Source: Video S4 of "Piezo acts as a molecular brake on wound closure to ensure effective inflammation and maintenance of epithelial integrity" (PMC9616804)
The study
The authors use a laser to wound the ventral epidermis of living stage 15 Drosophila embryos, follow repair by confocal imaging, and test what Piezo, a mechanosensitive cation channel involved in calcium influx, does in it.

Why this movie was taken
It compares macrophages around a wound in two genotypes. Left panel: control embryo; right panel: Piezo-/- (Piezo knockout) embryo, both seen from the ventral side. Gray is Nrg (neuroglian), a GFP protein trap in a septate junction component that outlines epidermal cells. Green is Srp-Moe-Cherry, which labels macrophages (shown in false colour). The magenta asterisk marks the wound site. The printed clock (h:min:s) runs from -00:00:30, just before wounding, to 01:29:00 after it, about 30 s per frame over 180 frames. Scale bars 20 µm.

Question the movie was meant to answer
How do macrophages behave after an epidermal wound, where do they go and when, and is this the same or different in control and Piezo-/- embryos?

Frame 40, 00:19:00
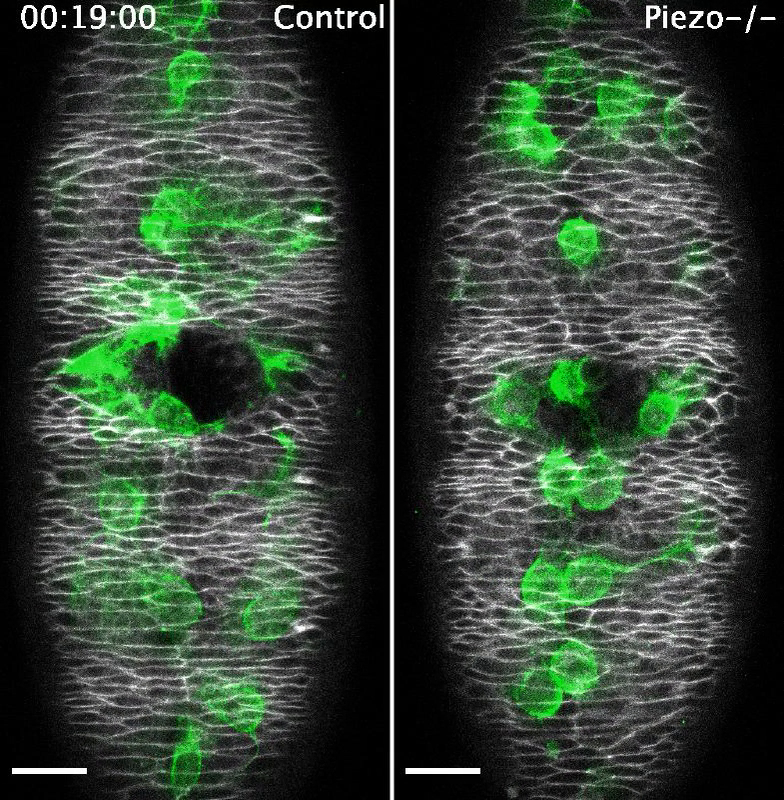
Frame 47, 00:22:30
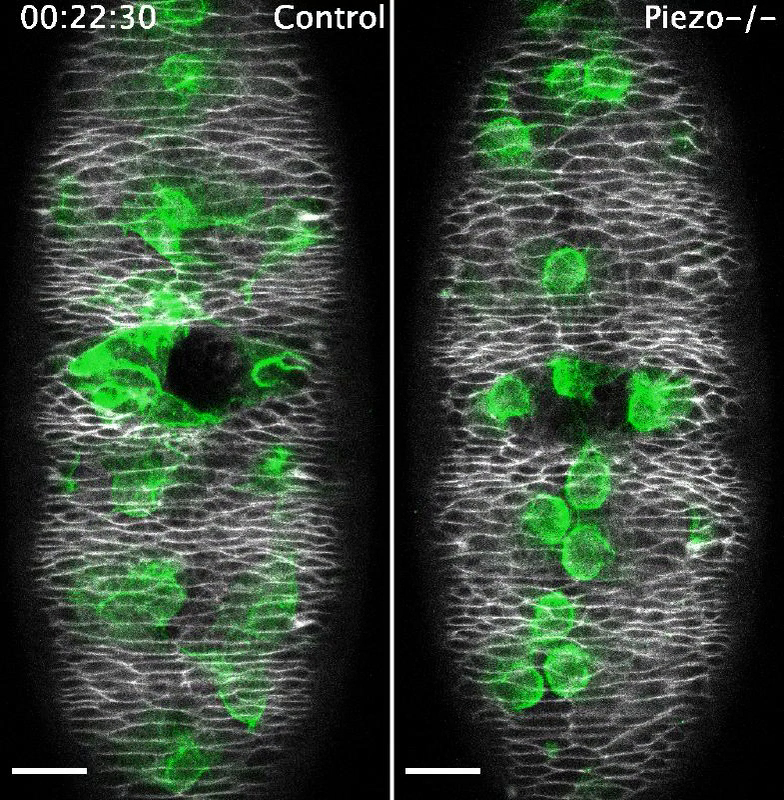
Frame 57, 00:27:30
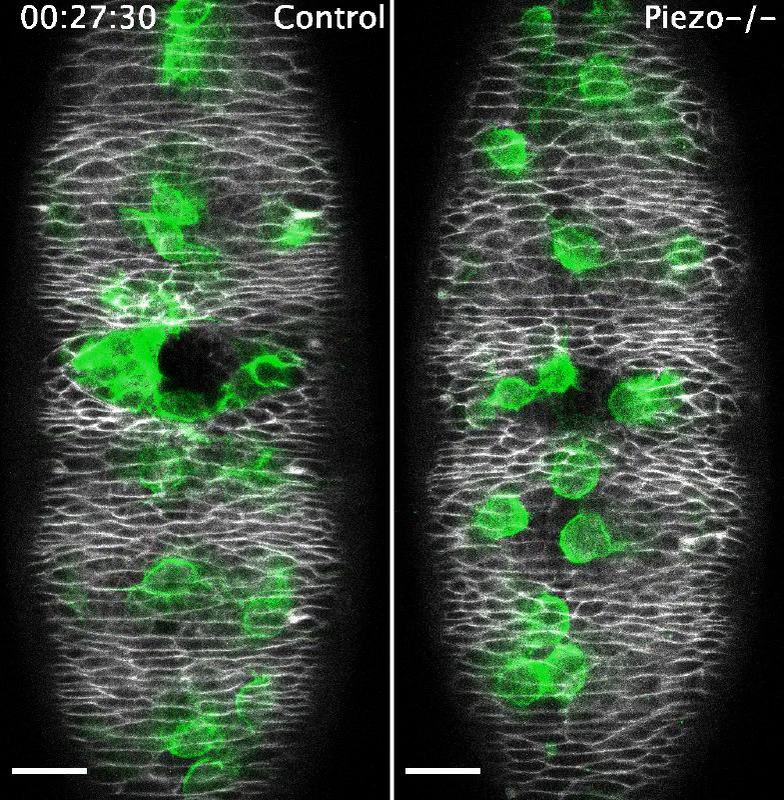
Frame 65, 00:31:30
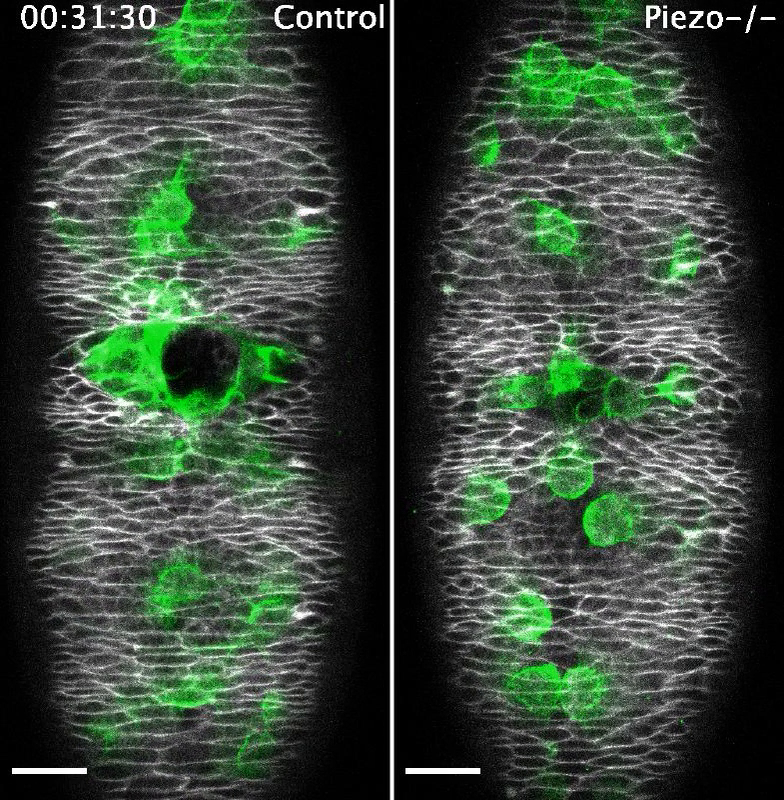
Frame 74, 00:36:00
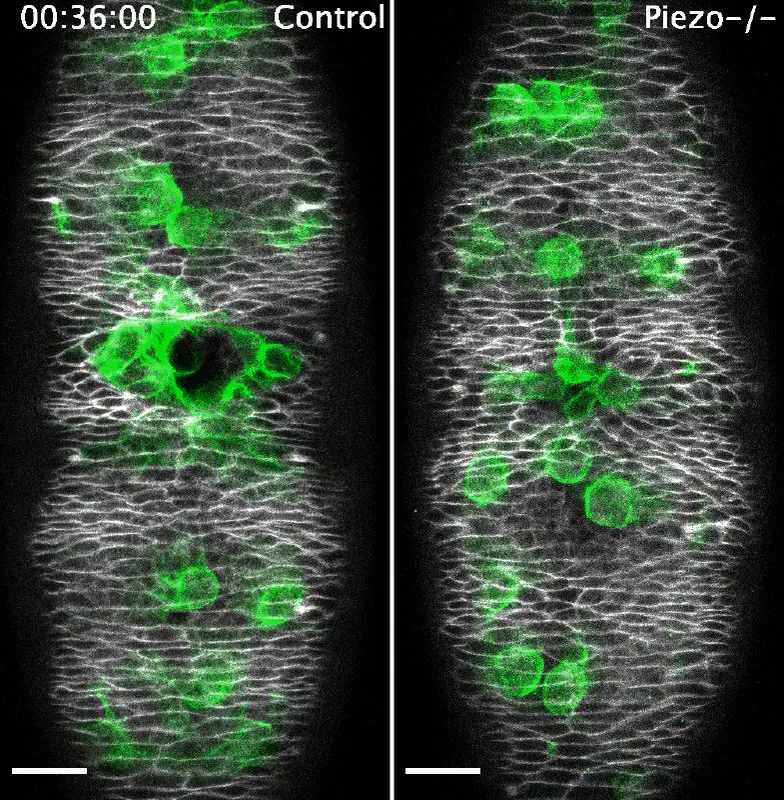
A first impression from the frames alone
Epidermis without Piezo closes about twice as fast, with a different time course. By the notes' measurements, both wounds reach similar maximum sizes. The Piezo-/- wound halves near 00:24:00 and is almost a point by 01:07:30. The control halves at about 00:43:00-00:48:00 and still holds about a tenth of its largest area at the end. The shapes differ too: the mutant closes in an early fast phase with a long tail, while the control creeps in steadily. A plain repair defect would predict the opposite. Piezo may normally restrain closure (inference), for example through calcium or tension feedback on the wound-edge actomyosin. With one embryo each, genetic background, stage and wound depth are alternatives.

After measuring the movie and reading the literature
Skin wounds close faster without Piezo (already published)
In the one pair of fly embryos filmed here, a skin wound in the embryo lacking the force-sensing channel Piezo shrinks to half in about half the time of the control, which is the main published result of the paper this movie comes from.

The observation is real for this pair, and it is the headline of the source paper.

Untested first: I found no experiment that restores Piezo and re-measures closure, and no macrophage-only knockdown.

In 1 of 1 knockout pair the wounds open to similar sizes, 1522 um2 in control and 1424 um2 in Piezo-/- at 5 min, by hand outlines of the Nrg margin. The mutant wound is half closed at about 23 min and almost a point by 67 min. The control is half closed at about 48 min and still open at 89 min, nearer 16% than the reader's tenth. Simulated outline errors leave the mutant earlier in 99.9% of draws, which says nothing about variation between embryos. My absolute areas, and my mutant closure rate, lie above the paper's plotted ranges, so the ratio is firmer than the sizes. Automatic segmentation failed on the control.

Video S1 is not a second example: it is the same two recordings. Video S2, epidermal Piezo RNAi, is independent and agrees in direction, but weakly by half-time: 27 against 34 min, earlier in only 77.5% of error draws, with a smaller starting wound. It is clearer later, 9% against 41% left at 44 min. The 'different time course' is seen in 1 of 2 pairs: the main control is nearly linear and the mutant tails off, but in Video S2 both genotypes favour an exponential. My first fit there had left out closed frames and is corrected.

The reading that Piezo restrains closure is the authors' own. Their groups, 7 and 7 knockout embryos for T50% and 5 and 5 for RNAi, carry it better than the movies do. Cause beyond that is inferred. They point to wound-edge intercalation and an uneven myosin cable, yet myosin unevenness does not differ at 25% closure, when the curves are already separating, so it is a poor candidate for starting the difference. A route through lower calcium, ROS and fewer macrophages also stays open, since macrophage numbers in RNAi embryos are not given. Dorsal closure is not faster, with only 3 controls.

The nearest other paper I opened reports the same direction in mouse skin and keratinocytes (PMC8577841). Nothing here is left as new: Fig 1C already plots the half-times and the curve shapes.

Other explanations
1. Genetic background, stage or wound depth (about 5%). For: one embryo each in the movie, no rescue. Against: 7 against 7 embryos with like initial areas, and a second genetic route, RNAi against a LexA RNAi control.

2. Fewer macrophages let the wound close faster (about 5%). For: the slow control wound is packed with macrophages, and recruitment is lower in the mutant (Fig 3I-J). Against: epidermal RNAi also speeds closure. Open: macrophage numbers in RNAi embryos are not given, so an indirect route from epidermis through calcium and ROS is not excluded.

3. Smaller starting wound (under 3% for this pair). Against: 1424 against 1522 um2. In Video S2 it could contribute (1045 against 1322), though in Fig 1G the groups do not differ.

4. Outline or display artefact (under 2%). Against: the mutant is almost a point at 67 min while the control is an open hole, and the half-time gap survives simulated edge errors.

5. General speed-up of epithelial closure (low). Against: dorsal closure rate not different (P = 0.60), but with only 3 control and about 6 mutant dots. Mutant epidermal cell number is slightly higher, not significant (P = 0.078).

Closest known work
PMC9616804 (opened): the same finding in the same embryos, with groups, statistics and epidermal RNAi. Nothing is left as new except putting the plotted curve shape into words.

PMC8577841 (opened): mouse epidermal Piezo1 knockout wounds are smaller at day 6 and keratinocyte scratches close faster, gain-of-function slower. Same direction; differs in animal, days-long healing by cell migration, and edge retraction as mechanism.

PMC11023636 (search abstract only): PIEZO1 described as inhibitory in re-epithelialization; leader cells and coordination in keratinocyte sheets.

PMC3629559 (search abstract only): calcium flash, DUOX and hydrogen peroxide after embryo wounding; background, not closure speed.

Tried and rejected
Automatic thresholding of Nrg (a full-resolution attempt, a check, returned nothing): rejected for the control because of leaks. Video S1 as a replicate: same recording. My first reading that curve shapes are reversed in Video S2: withdrawn, because it left out the closed frames of the RNAi wound; with them both genotypes favour an exponential. It still does not support a Piezo-specific shape.

